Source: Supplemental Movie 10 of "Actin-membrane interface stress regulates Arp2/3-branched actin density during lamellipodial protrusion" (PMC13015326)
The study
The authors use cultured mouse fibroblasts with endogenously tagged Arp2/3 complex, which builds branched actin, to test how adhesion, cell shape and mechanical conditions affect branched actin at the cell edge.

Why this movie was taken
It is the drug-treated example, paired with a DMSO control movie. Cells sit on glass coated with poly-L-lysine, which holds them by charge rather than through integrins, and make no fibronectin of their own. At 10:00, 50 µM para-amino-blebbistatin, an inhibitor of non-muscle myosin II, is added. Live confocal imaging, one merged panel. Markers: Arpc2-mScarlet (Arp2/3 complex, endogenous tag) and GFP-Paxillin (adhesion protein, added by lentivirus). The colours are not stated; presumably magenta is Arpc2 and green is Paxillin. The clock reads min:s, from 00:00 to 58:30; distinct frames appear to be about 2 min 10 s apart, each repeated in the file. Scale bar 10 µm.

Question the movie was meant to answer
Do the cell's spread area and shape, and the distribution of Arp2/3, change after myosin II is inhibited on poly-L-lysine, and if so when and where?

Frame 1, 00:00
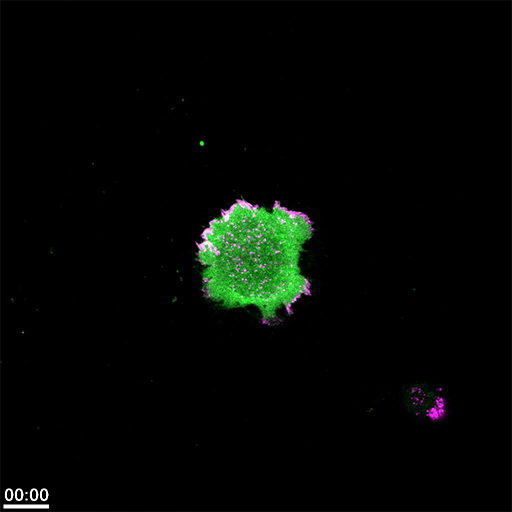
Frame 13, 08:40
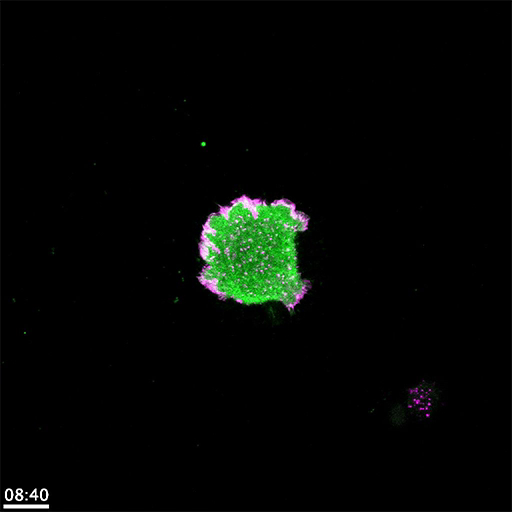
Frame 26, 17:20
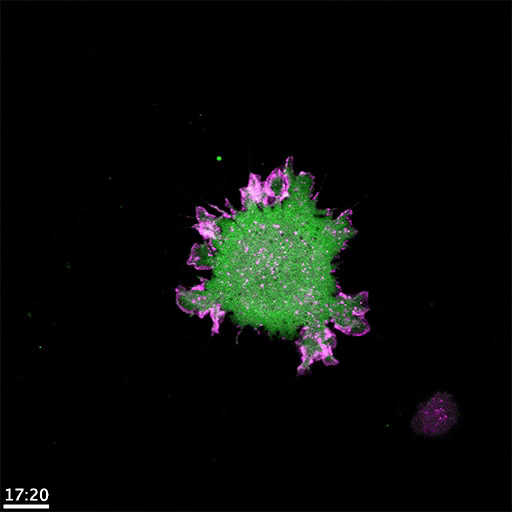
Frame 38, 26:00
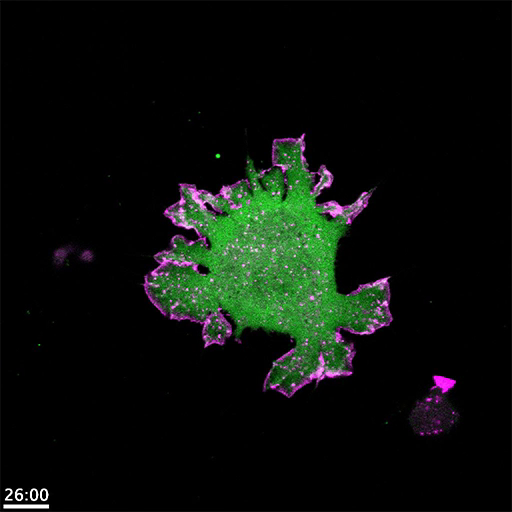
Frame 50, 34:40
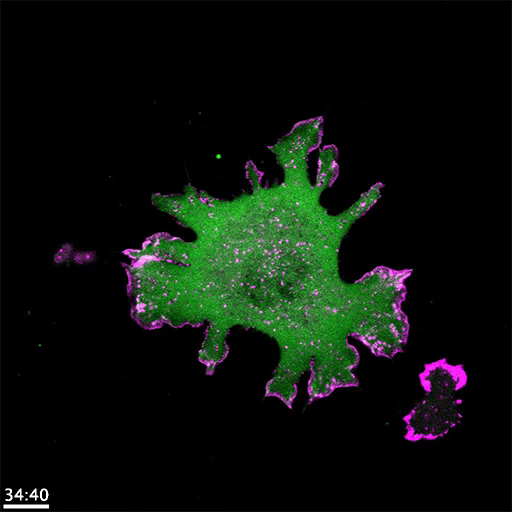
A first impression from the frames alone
Edge geography from before the drug appears to be inherited by the star shape afterwards. Seen: before drug the right side is concave and Arpc2-poor between two Arpc2-capped corners. After drug the upper corner becomes an arm and the lower corner region becomes the right fan and lower lobe, while the side between grows only brief Arpc2 tufts (13:00-17:20) and is concave and smooth again to the end. Inference: because the pattern outlasts myosin inhibition, contraction may not be what stores it. Persistent Rac/WAVE domains, membrane curvature, septins, residual bundles or patchy coating could hold the memory. Chance agreement in a single cell is possible.

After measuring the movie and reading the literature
Cell edge pattern only briefly guides later arms
In the one fibroblast filmed with myosin blocked, a notch on its right side stays hollow and poor in branched actin, but the edge as a whole keeps its earlier branched-actin pattern for only about 15 minutes and that pattern does not predict the final star shape.

The general claim, that the pre-drug edge is inherited by the star shape, did not hold in the one blebbistatin cell available. Against rotated and mirrored outlines, the pre-drug Arpc2 map does not predict growth at 41 min (r=0.16, p=0.78). At 13 min it does (r=0.56, p=0.028), but four times were tested, and with correction this is about 0.11. Other measures conflict: fixed-angle growth is flat or negative, unsmoothed lineage is null, smoothed lineage is positive at 19.5-28 min. The test can find inheritance: it gave r=0.72-0.90 in the viscosity cell, though that elongated cell is an easy case.

The local picture is right. The right side is concave and poor in Arpc2 between two capped corners before the drug; one corner becomes an arm and the other a fan and a lower lobe. Above the fan this side stays smooth, concave and poor in Arpc2 to the end. It was not inert, though. It advanced about 5 um by 15 min, with Arpc2 close to the edge mean at 13:00, and then stalled. A stage jump and a brightness step at addition are real but do not make the pattern.

The Arpc2 map resembles its former self to about 22-26 min and is gone by 30; the outline stays above controls to 26 min. The DMSO cell loses its Arpc2 map by 21 min, though it also shrinks, so persistence through myosin inhibition is nothing exceptional. Of three notches left at 41 min, two began in above-median Arpc2.

Cause is untested. Arpc2 and convexity are almost one variable before the drug (r=0.84), and uniform dilation alone correlates with Arpc2 (r=0.47). The economical inference is that protruding corners go first and passive tension holds the edge between arms. Rac/WAVE, septins, residual bundles and coating remain unmeasured.

The paper plots this cell's outlines (Fig. 4A). By eye, both blebbistatin cells in Fig. 6C, one of them Arp2/3-null, keep several corners and gaps; if measured, that would argue against branched actin as the store. The nearest paper opened, PMC8391736, already shows concave arcs without myosin IIA. What is left is a small, single-cell case. The next step is the rotated-outline test on the 25 cells behind Fig. 4B and the cells behind Fig. 6D.

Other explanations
1. Stored Rac/WAVE domains. For: Arpc2 map resembles its former self for about 12-15 min of drug. Against: map gone by 30 min; the quiet side reached near-mean Arpc2 at 13:00. No reporter. About 8%.
2. Septins, residual bundles or incomplete inhibition at the notch. For: smooth edge stalled 15-37 min. Against: nothing measured; not testable. About 12%.
3. Patchy coating. For: stable notches. Against: the right edge crossed about 5 um of that ground. Coating not imaged. About 5%.
4. Chance in one cell. For: best p about 0.11 after correction, conflicting measures, 2 of 3 late notches start in above-median edge. Against: self-correlation of the Arpc2 and outline maps. About 9%.
5. Artefact (stage jump, signal step, held frames). All present, but the concavity is there from frame 1 and the jump was corrected. About 1%.

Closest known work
Nearest: PMC8391736 (opened, passages). Same: concave arcs between adherent arms without myosin IIA. Differs: U2OS knockouts on cross patterns, other isoforms present, no acute drug, no inheritance of sites.
PMC3237434 (opened, passages): fibroblasts on square islands extend lamellipodia from corners, not sides. Same: corner-over-side layout. Differs: PDGF on matrix islands; passages read show no myosin inhibition.
PMC4766498 (opened, passages): Y-27632 pulses start protrusion in REF52 fibroblasts. Differs: no prior-site map in the passages read.
PMC8185649 (abstract only): WAVE at saddle curvature.
Left as new: only a before-and-after Arpc2 edge map across acute myosin inhibition in one cell, showing brief persistence and no final prediction. No paper asking this was found, in 6 searches of titles and abstracts.

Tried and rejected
Fixed-angle growth map: negative; lobes sweep sideways, so weak at late times. Edge lineage with shifted vertices as null: positive only when smoothed, and biased because convex points own more outside area; replaced by rotated outlines. Depth of old edge: mixed p values that mostly reflect the null's geometry. First rotation script returned nothing. One wide right-side window mixed in the fan after 39 min; split into rows. Growth after 41 min untested because the mask meets the neighbour. DMSO growth test not run: the cell shrinks; its Arpc2 map was run instead, skipping the defocused second image.

